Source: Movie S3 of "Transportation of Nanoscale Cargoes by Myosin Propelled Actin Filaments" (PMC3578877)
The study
The authors use the in vitro motility assay, in which heavy meromyosin (HMM, a myosin II motor fragment from rabbit fast muscle) is adsorbed to a silanized cover glass and actin filaments lie on it in an ATP-containing solution. They test how cargoes of different size, number and mode of attachment affect actomyosin function. No cells are present; all proteins are purified.

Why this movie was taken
It belongs to the experiments with cargo attached along the filament sides. Rabbit actin filaments are covalently biotinylated, labelled with Alexa-488 phalloidin, and briefly incubated with streptavidin-coated quantum dots (emission maximum 605 nm). Assay solution: a80 (80 mM ionic strength, 1 mM MgATP). Single panel, epifluorescence or TIRF (not specified). The first few frames use the FITC filter set and show whole filaments (green in the first frame); the remaining frames use the TRITC filter set and show the quantum dots (small bright spots in the last frame). Colours are pseudocolours. 5 frames per second, real time; field 85×85 µm; no printed clock or scale bar.

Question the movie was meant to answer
Where are quantum dots found relative to the filaments, and how does each behave over time on the HMM surface?

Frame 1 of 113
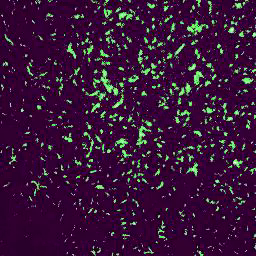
HMM, the double-headed motor fragment of fast muscle myosin, coats the glass, and its heads work on actin filaments lying just above it. In this assay each head binds actin, releases phosphate and ADP as it swings, then takes up fresh ATP and lets go; because the filament is polar, many unsynchronised heads drive it pointed end first, normally at several µm per second. Here the actin also carries covalent biotin, so streptavidin quantum dots can attach along its sides. A dot could ride as cargo, hinder nearby heads, or tether the filament by sticking to the surface. The experiment asks which of these happens, and where the dots sit.

Alexa-488 phalloidin now shows the actin itself, while the dots are not yet visible. The surface holds a dense population of mostly short filaments, about 1–3 µm long, with a few straight or gently curved ones reaching roughly 5 µm. Irregular, branched-looking clumps lie among them; multivalent streptavidin dots probably bridge some biotinylated filaments, though chance overlap at this density could look the same. Filaments appear sparser and thinner toward one corner, perhaps because illumination is uneven. A single frame cannot tell gliding filaments from stalled ones.

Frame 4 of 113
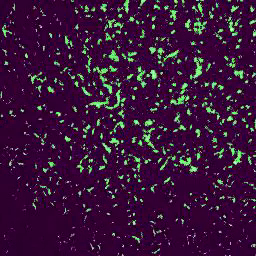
HMM is now clearly moving much of the actin: within about 0.6 s the short filaments have rearranged almost everywhere, so active heads are cycling on ATP even though the actin is biotinylated and probably carries dots. At several µm per second a filament would advance 1–2 µm between images, about its own length and the spacing to its neighbours, so most cannot be followed individually. One straight filament, about 4 µm long, appears to shift along its axis by roughly 2–3 µm, as expected of gliding.

Larger clumps behave differently. Several stay within a few µm of where they began while their outlines change, one opening into a ring-like shape. Dots may cross-link filaments of opposing polarity, so motors pull against each other, or dots may hold filaments to the surface; neighbours passing through could also change the outlines. The dots remain unseen here, so these causes cannot yet be separated.

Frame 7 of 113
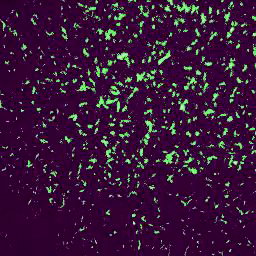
HMM keeps driving actin across the surface, but larger assemblies still lag behind. Most short filaments reposition at every 0.2 s step. One thick, straight filament or bundle, about 5 µm long, advances roughly 2 µm along its axis in the first step. Another filament then crosses it and makes the outline broad and hooked, but its trailing end moves on by about 2.6 µm over the 0.6 s. It therefore keeps gliding at roughly 4–4.5 µm/s. The motors probably meet no lasting tether here; the apparent hesitation comes from the passing neighbour.

Near the middle, a crooked clump draws out into a chain and holds within about 2 µm, as expected if motors pull on linked filaments. By contrast, a 6–7 µm body to one side separates into pieces within two or three images, probably overlapping filaments parting, or one breaking under uneven pull. Not every clump is therefore a stable cross-link. With quantum dots still unseen, their part in holding any clump remains a guess.

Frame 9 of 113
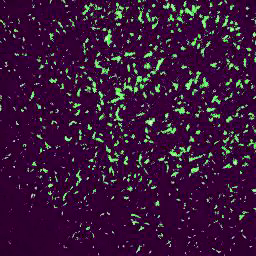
HMM is driving free filaments at close to full speed while individual sites still hold others. One thick filament or bundle, about 5 µm long, keeps its form well enough to follow. It slides roughly 2.5–3 µm along its axis in 0.4 s, about 6–7 µm/s, and steers gradually to a steeper heading. That is a typical rate for fast muscle HMM, so whatever is bound to it is not slowing it strongly. Steering fits a leading tip that searches for the next heads while the rest follows.

The chain near the middle behaves differently. Its compact head stays within about 1 µm, while its tail first draws into a line and then appears as separate short pieces. The head is probably tethered or caught between opposing motors, whereas the tail seems to be filaments that were only aligned with it, or that broke off under pull. A ring-like clump nearby also lingers. Quantum dots could be the anchors, but remain unseen.

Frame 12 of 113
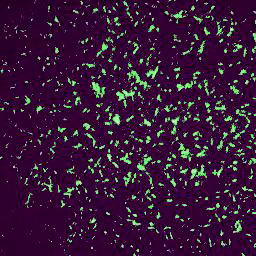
HMM is now turning one of the filaments it drives as well as sliding it. The thick filament or bundle, the one that was gliding at 6–7 µm/s, curls sideways at its leading end into a hook. Its rear still follows by about 3.5 µm over the 0.6 s, near 6 µm/s, so it is steering rather than stopping, although the tip gains little in the last image. New heads binding the tip off-axis would do this; an obstacle at the tip, or a second filament joining it, could look similar.

HMM leaves other actin in place. A compact node nearby stays within about 1.5 µm while arms open into a V, then a U, and are gone by the last image, probably filaments crossing or pivoting at a site that holds actin. Such sites are common: over the first 2 s, some 120 small spots keep actin in every image, far more than chance overlap among moving filaments would give. They are probably short filaments or fragments gripped by the surface or by heads that do not cycle.

The actin signal dims toward one edge and brightens at the opposite one within the last image while the held spots keep their places, so illumination is shifting, not actin. Quantum dots remain unseen, so their part in these arrests is unknown.

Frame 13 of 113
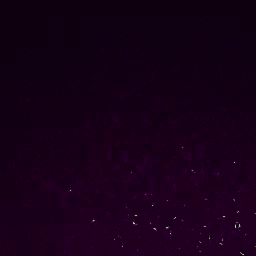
The actin filaments are almost certainly still being driven by HMM; what has changed within 0.2 s is which molecules can be seen. Actin cannot depolymerise or leave the surface everywhere in one image, especially when phalloidin stabilises it, so the near-total loss of the Alexa-488 signal marks the switch from the FITC to the TRITC filter set, caught partway.

The few dozen bright marks remaining toward one side are the last lit actin rather than quantum dots. Every one lies within about 0.7 µm of actin seen 0.2 s before, where only about a quarter would by chance, and several are short rods rather than points. The compact, ring-like body that stays in place is among them, so it is actin that HMM has not moved.

The loss of signal on the dark side says nothing about motility there. Whether dots sit at the slow clumps, or ride on freely gliding filaments, must wait for steady TRITC images.

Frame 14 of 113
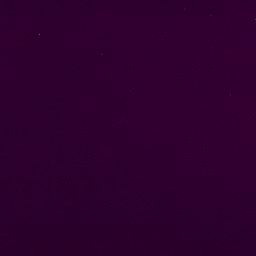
The actomyosin system probably has not changed; the filter switch is still under way, so neither filaments nor quantum dots can be followed yet. The bright rods and points on one side, the last lit actin, all vanish within 0.2 s, including the ring-like body that had stayed in place. Gliding at 6–7 µm/s would carry a filament only about 1.3 µm in that time, so motor activity cannot explain the shared loss; only the light path can.

A few faint, point-like signals now appear, mostly toward the opposite side. The image still belongs to the actin series, as its unchanged rendering shows, so they are more likely traces of actin or noise than streptavidin quantum dots seen through the TRITC set. Whether the dots sit on actin, ride with it or stick to the HMM surface remains untested.

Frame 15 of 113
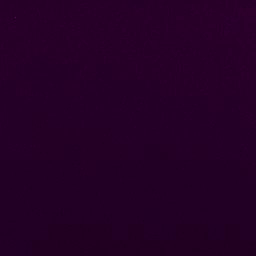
Nothing can be read about the motors here: the filter switch still hides the proteins, and HMM is presumably still driving actin unseen. The faint points of 0.2 s ago are all gone, and only one weak point remains, near a corner. It lies about 10 µm from the nearest earlier point, so gliding would have to reach some 50 µm/s to link them, far above the 6–7 µm/s measured on the actin. They are therefore not one object carried along.

The shared loss fits fading traces of actin or noise. Quantum dots under TRITC light should mostly have persisted, because blinking hides single dots and is unlikely to hide all at once. The lack of dots here says nothing about how many are bound.

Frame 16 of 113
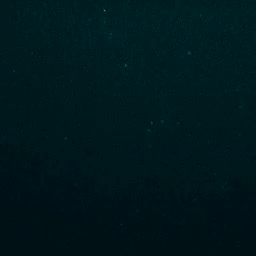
The streptavidin quantum dots are probably coming into view for the first time. About a dozen compact points appear at once across the surface, none drawn out into a rod as actin was, which fits single dots or small groups of them seen through the TRITC set. HMM is presumably still moving the unlabelled-looking actin beneath them.

The visible dots are far fewer than the filaments seen earlier. If this holds, most filaments carry no dot, as a brief incubation might give. However, light is still weak and uneven, so faint or blinking dots may be missed, especially on the darker side. Near the middle, four or five dots lie about 2.5–5 µm apart; they could share a held actin clump or sit on separate filaments.

Some 0.8 s have passed since the last full actin image, enough for a free filament to glide about 5 µm, so dots cannot yet be matched to moving filaments. One image also cannot separate riding dots from stuck ones.

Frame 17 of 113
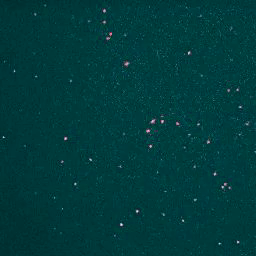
The streptavidin quantum dots are now clearly in view, and most of those that can be followed are not being carried at full gliding speed. With TRITC light even in this image, roughly 60 points appear, many on the side that was dark, so my count of a dozen was limited by light. They still seem fewer than the filaments.

A free filament would move a dot about 1.3 µm in 0.2 s. Most dots seen in both images instead stay within about 0.3 µm, suggesting that they are stuck to the HMM surface or sit on tethered actin. Two, one in the central group and one above it, shift about 0.6–0.7 µm and look stretched along that direction, so they may be riding slowly or starting to move; the weak earlier image makes this tentative.

Neighbours 1–2 µm apart, including a trio, could share a filament or clump. Dots first seen now cannot yet be judged, and fast ones would be blurred and easier to miss.

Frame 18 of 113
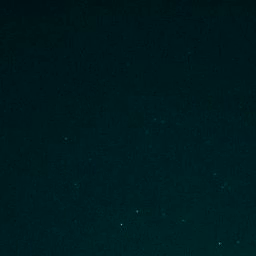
The quantum dots mostly hold their places while HMM is probably driving one of them across the surface. All the dots dim together within 0.2 s, strongest away from the lower edge, which points to the light path still changing. Blinking or detachment would remove dots one by one. The even light of 0.2 s ago was therefore only passing, and missing dots cannot be counted as lost.

Roughly fifteen dots remain traceable, and most sit within about 0.2 µm of their last position, against the 1.3 µm expected of free gliding. This strengthens the case that they are stuck to the surface or held on stalled actin. In the central group, one dot moves about 0.9 µm along the direction in which it was stretched, roughly 4–5 µm/s, while its neighbour stays put. It probably rides a gliding filament, and the two are unlikely to share one. Another dot in the group shifts about 0.6 µm but is faint, so it may only be starting to move.

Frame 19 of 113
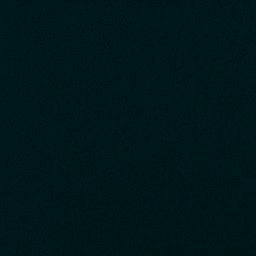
The quantum dots have almost certainly stayed where they were or kept riding while HMM worked on unseen, because every one disappears within 0.2 s, including the brightest that had held still. Independent blinking would not darken all of them at once, and biotin-streptavidin bonds are known to last far longer than this, so mass detachment is very unlikely. The light path is still changing, and the fading 0.2 s earlier was its start.

The points of the last three images remain best read as dots: many kept the same places from one image to the next, and all are compact. The contrast between held points and one moving at 4–5 µm/s stands as a tentative result, since an optical shift would have displaced neighbours together. Points that return to their old places under steady light would support surface sticking or stalled actin.

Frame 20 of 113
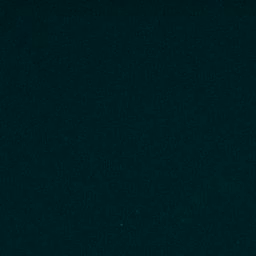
The streptavidin quantum dots are probably starting to come back into view, but too few to show what HMM is doing to them. Two compact points stand out toward the lower edge, about 7 µm apart, with perhaps two fainter ones further along that side, and the background is slightly brighter and grainier than 0.2 s ago. Since nothing could be seen in the previous image, the points cannot be tracked across the interval, and neither riding nor sticking can be read from them.

The 7 µm gap is longer than nearly all the filaments seen earlier, so the two clearer points probably sit on separate filaments or directly on the surface. Dots emitting under weak returning light would look like this, with only the brightest, or small groups of dots, rising above background. The missing majority therefore does not mean dots have left the actin, and the test of whether held dots return to their old places remains open.

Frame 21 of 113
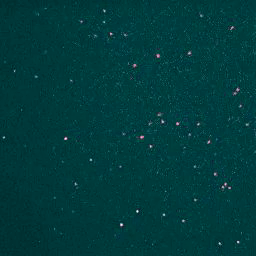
The quantum dots are back in view while HMM presumably keeps driving actin beneath them, and most are being held, not carried. The five points of 0.2 s ago all coincide with dots now, within about 0.2 µm, where free gliding would have moved them about 1.3 µm. The longer test is stronger: of some 60 dots seen 0.8 s earlier, before the dark interval, about 40 are back within roughly 0.3 µm, a time in which a gliding filament covers 4–5 µm. They are stuck to the HMM surface or bound to stalled or tethered actin.

About 60 compact points are visible, including the central group and the close trio. Neighbours roughly 1–2 µm apart could share a filament or clump.

HMM has carried a few meanwhile. The dot above the central group now lies about 2.3 µm further along its earlier direction. A dot in the group that had barely begun to move is probably the one now about 2.5–3 µm from its old place. It looks elongated, which fits movement during the exposure.

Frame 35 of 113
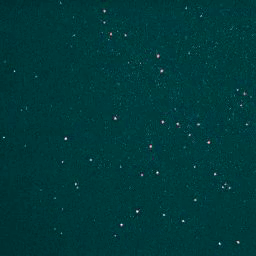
HMM is carrying a minority of quantum dots across the surface while most stay held, so both fates coexist under steady light. Two bright dots near the middle can be followed for 2.8 s. One travels about 12 µm at roughly 4–5 µm/s along a smoothly turning path, as expected of cargo on a steering filament. The other starts at a similar speed, creeps at about 1 µm/s for some 0.8 s, then resumes, ending about 9 µm away. A transient tether, perhaps the dot catching the surface or a few non-cycling heads, probably held it and then let go. Heads insensitive to ATP are known to obstruct sliding in this assay (PMC6494787). At least six other dots ride for shorter stretches; one near the edge glides about 3 µm in the first second, then stays put.

About 40 others, including the trio, stay within 0.2 µm, which rules out drift; several flicker in place, fitting blinking. Nearly a third of those in the well-lit actin area lie where actin had persisted in the earlier images, several times more than chance, so they probably sit on arrested actin. Most of the rest had no lasting actin beneath them and are probably stuck to the surface or on filaments that stopped there later.

The riders' 4–5 µm/s is close to the roughly 5 µm/s that the thick filament averaged earlier, so a dot need not add much drag.

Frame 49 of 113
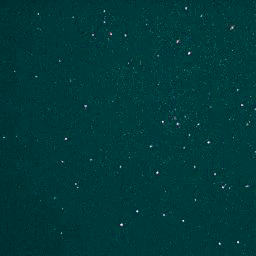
HMM carries some dot-bearing filaments smoothly while it frees one held dot and leaves another caught; most quantum dots stay fixed. One dot covers about 12 µm in 2.8 s, at 3.5–5 µm/s, and turns by some 60°, as cargo on a steering filament would. The other starts at about 3 µm/s, then runs at 4–5.5 µm/s for some 11 µm, so whatever slowed it acted only briefly. A third, smeared dot enters from the edge at about 5–6 µm/s. A side-bound dot therefore need not always slow gliding.

Arrest works both ways here. The dot near the edge that stopped 2.5 s earlier restarts and moves off at 3–4 µm/s, so its filament was intact and its anchor gave way. A fainter dot, by contrast, rides in at about 4–5 µm/s and comes to rest close to two held dots, staying there for the last 0.8 s.

About 40 dots remain within about 0.2 µm. One held dot fades out, then returns faintly in the same place, which fits blinking rather than detachment. A brief shared blurring, probably focus, also hides faint dots, so their number cannot be compared across the interval.

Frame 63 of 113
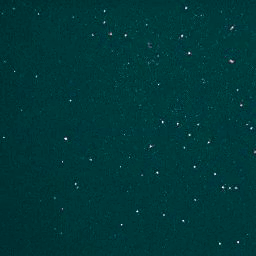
HMM drives a caught dot round in a tight circle, so arrest of a filament does not mean that its motors have stopped. The dot that came in smeared from the edge advances about 2.5 µm in 0.4 s, slows beside two held dots, then circles in one sense. It makes about one and a half turns in 1.6 s, at a radius near 0.7 µm and roughly 3.5 µm/s, well beyond the 0.2 µm scatter of held dots. Its filament is probably pinned at one point and bent round by the heads behind; steady rotation of this kind is expected for a pinned filament on a bed of motors (PMC12056559).

Other riders are caught without circling. A second dot rides about 5 µm at 3.5–4 µm/s, then sits still for the last second. A third slows from about 3 µm/s and then shifts only about 1 µm. Possible anchors are the dot itself or a few heads gripping actin without cycling.

Another bright dot enters and glides 7–8 µm at about 5 µm/s, so HMM has not failed generally. A central rider covers some 8–10 µm at 4–5 µm/s and grows faint, more likely by blinking or defocus than by leaving its filament.

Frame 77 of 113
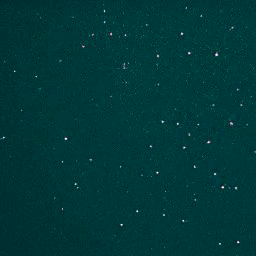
HMM now shows both transitions: it frees a caught quantum dot to glide again and brings a gliding one to a stop. The rider that had stopped in the previous images stays still for another 0.4 s, about 1.7 s in all, then travels some 11 µm at 4–5 µm/s in a gently turning path. Its actin must have been intact and its arrest reversible. A bond giving way or a few blocking heads detaching would explain the sudden restart.

The bright dot that entered earlier advances another 5–6 µm, then stays fixed for 1.4 s. The central rider that had faded shows up again further along its line, still at 4–5 µm/s, then comes to rest, so it had dimmed rather than left. A third rider passes beside a held dot in an uneven run, nearly stopping for about 0.6 s before recovering to roughly 4 µm/s, probably through brief tethers.

The dot beside the held pair circles on for more than one further turn, then creeps at about 1–1.5 µm/s near the middle of its circle, as if its filament had jammed. Another dot swings once round a site about 1 µm across, with rests, fitting a pinned but still driven filament. Most others stay put; one brightens in place, which fits blinking rather than new binding.

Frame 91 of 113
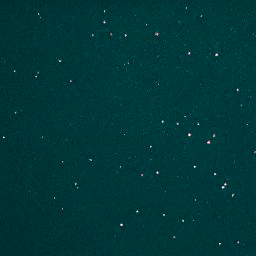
HMM keeps freeing caught quantum dots. The bright dot that had been swinging round one site rests for about 0.4 s, makes a last partial swing at 1–3 µm/s for roughly 1 s, then glides some 6 µm at 4.5–5 µm/s. It had been held for about 6 s. The motors probably pulled its filament round the anchor until the anchor let go, though one dot cannot report the whole filament's shape.

The dot beside the two held dots also loosens. It leaves its small circle, loops first in the opposite sense and then back in the original one over 2 µm or more, and moves outward at about 4 µm/s in the last images. Reversals like this are predicted when motors briefly clamp a pinned filament near its anchor (PMC12056559); a slipping anchor is the other possibility.

The uneven rider turns by roughly 90° over about 9 µm at only 2.5–4 µm/s without stopping, so it may carry steady drag. By contrast, another glides about 11 µm at 4–5.5 µm/s on a nearly straight path.

Most others stay fixed. Several fade or brighten in place, and one bright dot dims out without moving, which suggests blinking rather than detachment.

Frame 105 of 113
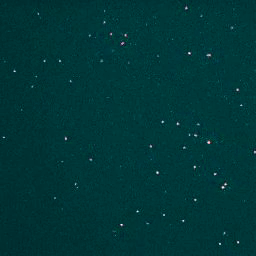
HMM releases three caught dots and drives several dot-bearing filaments past held dots without arrest, so a fixed dot is not a general roadblock. The dot that had circled beside the held pair for several seconds breaks free and runs 13 µm at about 4.6 µm/s, so its filament survived the pinning. A fainter dot, fixed since it was caught more than 9 s ago, leaves at once at 4–5 µm/s. The bright dot, still for about 6 s, shifts only about 0.4 µm, then some 2 µm in 0.4 s. The last two look as if a single tether failed.

The slow rider closes on a bright held dot, merges with it into a single spot, then emerges on the far side while the held dot stays put. If it is the same dot throughout, it covers about 8 µm at 2–3.5 µm/s. The dot that was released earlier glides some 12 µm at 3.5–5.5 µm/s, passing within about 2 µm of a second held dot that does not move. Captures therefore probably depend on actual contacts, such as streptavidin sticking to the surface or non-cycling heads gripping actin.

Most dots stay fixed; a bright one dims, recovers and dims again in place, supporting blinking.

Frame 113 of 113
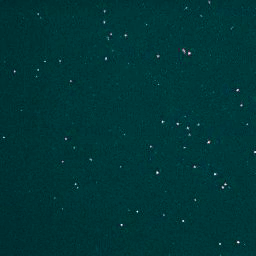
HMM is still driving dot-bearing filaments at nearly free speed at the end, while most quantum dots never leave their sites. The bright rider released in the previous images covers about 8 µm in 1.6 s, roughly 5 µm/s, and runs close beside a bright held dot without slowing or lastingly shifting it. A second curves over about 7.5 µm at almost 5 µm/s, and the dot that once circled passes within about 1.3 µm of a held dot near the edge. These passages strengthen the view that held dots do not block neighbouring filaments.

In the central group, the slow rider that had crossed a held dot advances about 3 µm in the first second, then moves only about 0.5 µm in the last 0.6 s, so captures also continue; a local tether or non-cycling heads probably hold it.

Side attachment is therefore compatible with transport, pausing, circling and lasting arrest. Several held dots only brighten or dim in place. Actin and dots were never seen in one image, but roughly a third of the held dots lie where actin had persisted early on. Those probably sit on arrested actin, while many others may be stuck directly to the surface. Where along its filament a riding dot sits cannot be told.

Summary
HMM heads cycle on ATP and drive polar actin filaments across the glass, while streptavidin quantum dots can bind biotin along the filament sides. From 0 to 2.2 s, most short filaments shifted at every image. One thick filament or bundle glided at about 5 µm/s on average, up to 6–7 µm/s, then turned sharply. Some 120 small spots kept actin in every early image, so the motors worked but part of the actin was held. The filter switch hid the proteins intermittently from 2.4 to 3.8 s; the first dots appeared at 3.0 s, and most were back in the same places after the last dark interval.

From 4.0 s, quantum dots were steadily visible, about 60 at a time. Some 40 stayed within about 0.2 µm for most or all of the movie. A minority rode, mostly at 3.5–5.5 µm/s, often along turning paths. Riders were caught throughout (for example at about 5, 9, 11, 14 and 22 s), and caught dots were released at about 7.6, 13, 16.6, 18 and 20 s. Gliding continued to the end, so HMM had not failed generally.

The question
Behaviour is answered clearly from 4.0 s (frames 21–113): most dots stay fixed, some glide, and individual dots pause, stop, restart or circle about one site. Single dots show several of these in turn: one bright dot glided, crept, glided again, was caught for 6 s and was then freed. Frames 35–49 show transport together with the first release and capture, frame 63 circling, frames 77–105 releases, and frame 113 the persistence of held dots. Side attachment is therefore compatible with motor-driven transport.

Location is answered only partly. Actin appears in frames 1–13 and dots later, with no shared image. Of 37 dots held in the well-lit actin area, 11 lie where actin was present in most early images, against about 3 expected by chance. These probably sit on arrested actin. Most of the others show no lasting actin beneath them and may be stuck to the surface. Riding implies attachment to actin, but the movie cannot show where along its filament a dot sits.

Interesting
Most arrested actin carries no visible dot: only about 16 of the 120 held actin spots have one within 0.7 µm. Dots are therefore probably not the main cause of arrest, and ATP-insensitive heads, known obstacles in this assay (PMC6494787), are a likely alternative. I am moderately sure, because dark dots would be missed. Blocking such heads with unlabelled actin, with and without dots, would test it.

One caught dot circled for about 3 s, one turn every 1.1–1.2 s at a radius near 0.7 µm, reversed, and then glided away. Its filament was probably pinned at one point while motors kept pushing, as simulations of pinned filaments predict (PMC12056559). I am fairly sure of the circling, less of the anchor. A companion recording with actin and dots visible together shows a curled filament that also keeps turning in place. Imaging both labels here would show whether the dot is the pin or rides the free part.

Arrest is reversible even after 6–9 s, and release can be abrupt or follow a last swing round the anchor. I am fairly sure of the restarts, less of the cause. One rider kept to about 3 µm/s while others neared 5 µm/s; dots may add drag, but filament length and ordinary variation could explain it. Comparing speed and release rates with dot number, against dot-free biotinylated filaments, would test both.

